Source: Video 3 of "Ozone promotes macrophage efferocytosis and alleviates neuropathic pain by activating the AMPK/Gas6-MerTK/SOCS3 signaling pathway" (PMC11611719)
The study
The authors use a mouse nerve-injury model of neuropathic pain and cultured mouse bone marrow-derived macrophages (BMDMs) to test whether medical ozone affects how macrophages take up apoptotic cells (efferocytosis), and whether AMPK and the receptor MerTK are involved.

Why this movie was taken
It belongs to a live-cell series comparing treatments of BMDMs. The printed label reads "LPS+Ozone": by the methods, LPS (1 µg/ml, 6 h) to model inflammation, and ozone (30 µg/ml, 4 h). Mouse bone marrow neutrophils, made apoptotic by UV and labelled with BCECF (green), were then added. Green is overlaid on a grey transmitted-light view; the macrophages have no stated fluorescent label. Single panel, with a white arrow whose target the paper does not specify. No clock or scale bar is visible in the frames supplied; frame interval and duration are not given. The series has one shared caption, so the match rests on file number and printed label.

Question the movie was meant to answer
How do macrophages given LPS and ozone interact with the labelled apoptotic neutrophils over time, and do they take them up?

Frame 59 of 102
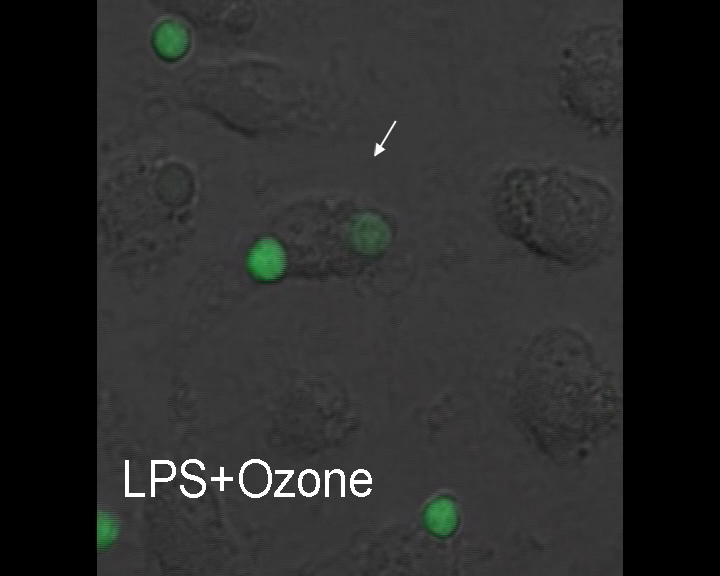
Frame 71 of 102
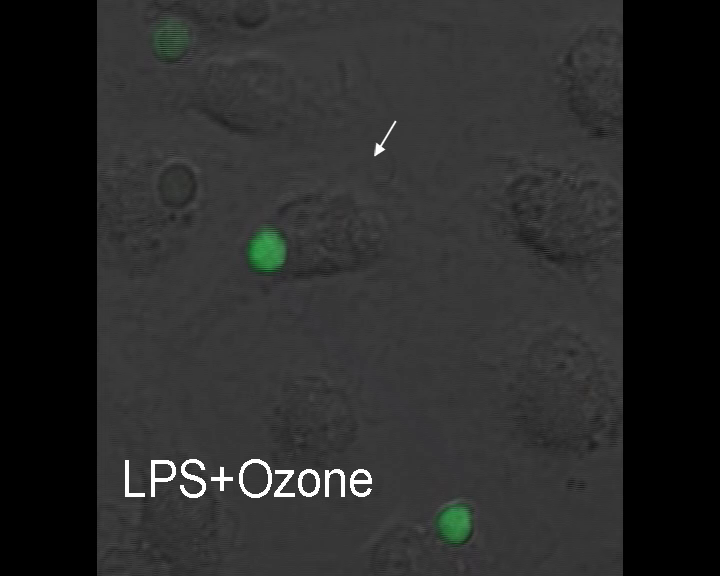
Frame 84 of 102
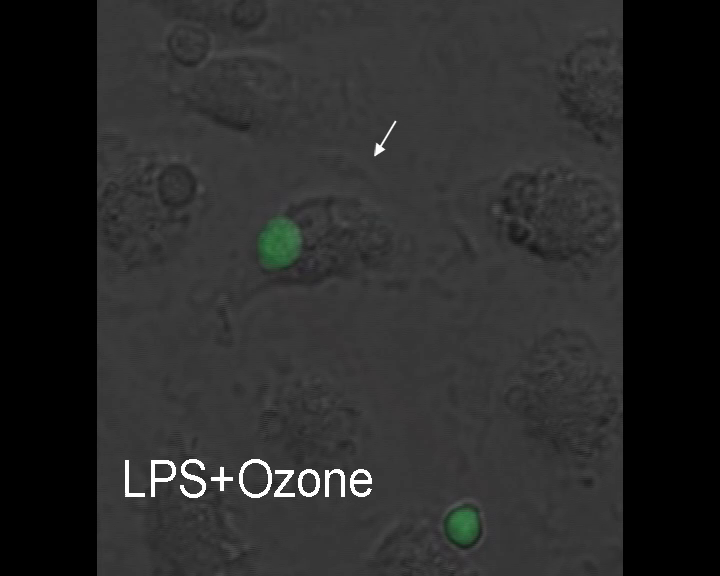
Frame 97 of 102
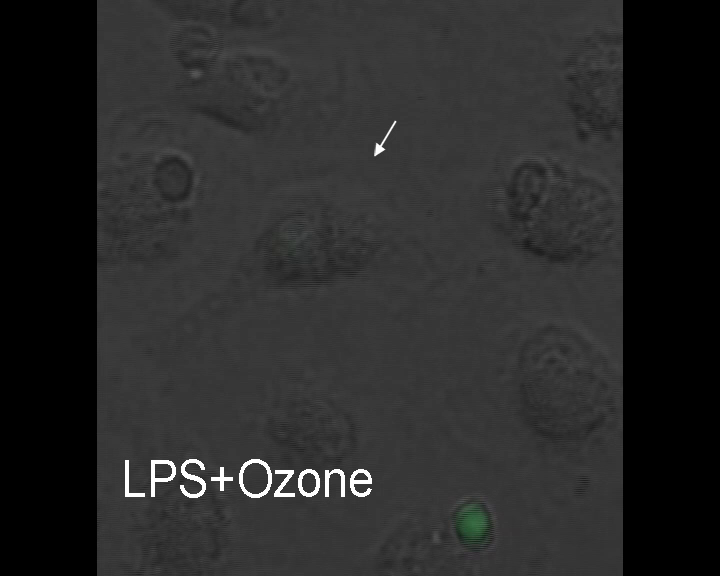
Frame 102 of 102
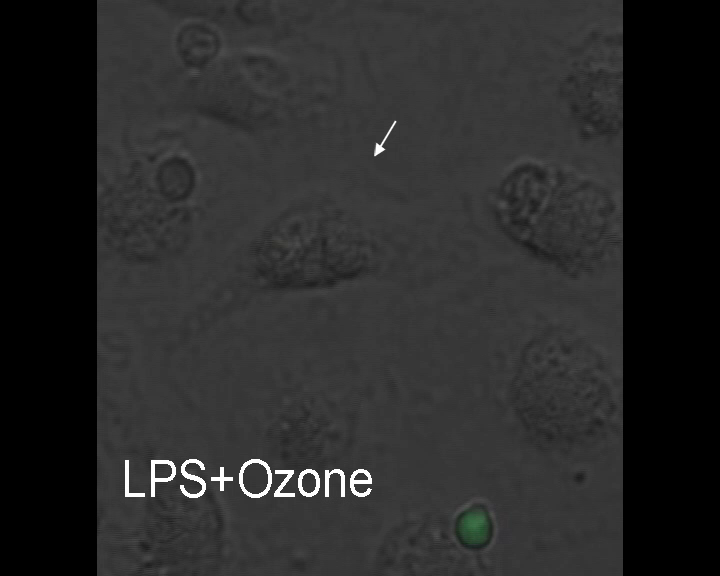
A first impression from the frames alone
The second corpse enlarges before it loses its dye, unlike the first. Seen: after staying compact for most of the movie, the middle neutrophil broadens from about 77, grows paler and is largest around 90-93, just before its signal collapses. The first corpse at the same macrophage keeps its size up to its sudden loss. The uppermost neutrophil was also large and pale (9-15) before fading. Inference: swelling and dilution of dye would point to secondary necrosis; flattening under macrophage traction or loss of focus would look similar. The two losses at one macrophage may therefore have different mechanisms.

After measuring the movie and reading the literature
A dead cell spreads before losing its dye
One dead neutrophil held by a macrophage slowly grew by about 60% in outline and paled over some 16 frames before its dye vanished; whether it swelled or was flattened cannot be told from this movie.

The tests that would decide the mechanism (corpse volume in z, a DNA dye that enters only leaky cells, a label insensitive to pH) cannot be run on this movie. What follows is a measured change in shape with an untested cause.

A neutrophil corpse at a macrophage can vanish from the green channel because it was acidified, digested, bleached, or because its membrane gave way. The first reader saw the second corpse at the arrow macrophage broaden and pale before vanishing, and suggested secondary necrosis.

The broadening is real. The corpse held 1105 +/- 24 px through frames 45-74, then grew smoothly to about 1760 px by 90 (+59%) while its mean signal halved; the dye was gone by 96. Each video field gives the same curve. Blur would more than double the edge width, which stays near 6 px. The bottom neutrophil dims and shrinks meanwhile, so fading alone does not enlarge the outline.

Such slow, large growth was seen in 1 of 6 dye-losing corpses here. Three others enlarge by 14-35% in one to five frames as dye goes; two grow early by 17-20%, then shrink through the fade. In five other movies none repeats it cleanly: two of five dye-losing corpses enlarge modestly and three shrink, while an unengulfed corpse that kept its dye also grew about 24% early on. Modest growth is therefore not distinctive. With one field per treatment, no link to ozone can be drawn.

Swelling followed by leakage is possible, and slightly preferred: paling follows area to the power -1.5, as dye diluted in a swelling sphere would, and the final fluorescent radius exceeds the earlier rim. But that exponent falls to -0.44 if fading of the bottom corpse in the same frames is used as the correction, and the optics are unknown. The corpse also slid into the macrophage and became elliptical just then, so flattening during engulfment is almost as likely. Acidification of the pH-sensitive dye may add to the paling. The upper-left neighbour's dye seems to fill an outline that was already there. Two mechanisms at one macrophage rest on one corpse against one and are not shown.

The passages read in the source paper, Figures 3, 4 and 7 and the supplement text report uptake, not corpse size or dye-loss kinetics; supplementary Figure S3 could not be viewed. Swelling in secondary necrosis is well known. What remains is one well-measured example and a caution: loss of BCECF need not mean digestion.

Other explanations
(a) Flattening or stretching during engulfment, about 40%. For: growth coincides with entry; corpse becomes elliptical (axes 40/36 to 54/41 px); V1 top corpse also enlarges during entry. Against: uncorrected paling is steeper than area growth; the first corpse at the same macrophage grew little. Not separable without z-stacks.
(b) Phagosomal acidification quenching BCECF (established pH-sensitive dye): may add to paling and final loss; does not explain outline growth. V5, engulfed with slow fade and shrinkage, fits this or bleaching.
(c) Dye spreading to fill an existing envelope. Supports: upper-left neighbour, fluorescent radius 16.4 to 19.0 px with rim 18 to 15-16 px. Less likely for the second corpse, whose final radius passes its earlier rim; but the rim could not be measured after frame 80.
(d) Field blending, drift, simple blur, peak-scaled threshold: tested, insufficient. A shift of the optical section is not excluded.
(e) Two mechanisms at one macrophage: n = 1 corpse against 1; not shown.

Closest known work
Nearest opened: PMC5216131 (passages): apoptotic cells not cleared go on to secondary necrosis with cytoplasmic swelling, ballooning and membrane damage, including time-lapse of etoposide-treated macrophages. Same: enlargement then loss of membrane integrity. Differs: no corpse held by a phagocyte. What is left as new: only the time course of one BCECF-loaded neutrophil corpse at a macrophage.
PMC8720079 (passages): graded dextran influx and efflux in secondary necrosis of L929 cells; no phagocyte.
PMC11024195 (passages): GFP quenched in acidic phagosomes; an alternative for green loss.
PMC7612538 (passages): corpses more compacted in fly macrophages than in glia; opposite direction.
PMC9184625 (passages): phagosome acidification; phagosome may hold fluid beyond cargo.
PMC1716176: abstract only, neutrophil secondary necrosis when clearance fails.
Seven searches (36 include topic variants) found no measurement of corpse enlargement before dye loss at a macrophage; not exhaustive.

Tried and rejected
Field blending: each field shows the same rise. Blur: needs edge 15 px, seen 6-6.7. Paling inflating area: bottom, V1 bottom, V4 right and V5 dim and shrink. Drift: about 5 px or less. My earlier statement that all fast-losing corpses enlarge was too wide: 4 of 6 here, 2 of 5 elsewhere, and V7 gains about 24% without losing dye. The -1.5 dilution slope as proof of swelling: dropped, it ranges -1.51 to -0.44 with the fading correction. V4 as a clear repeat: downgraded. Rim radius after frame 80: failed, rim lost against the macrophage. Not run: z-stack, DNA dye, second label, Videos 6 and 8.

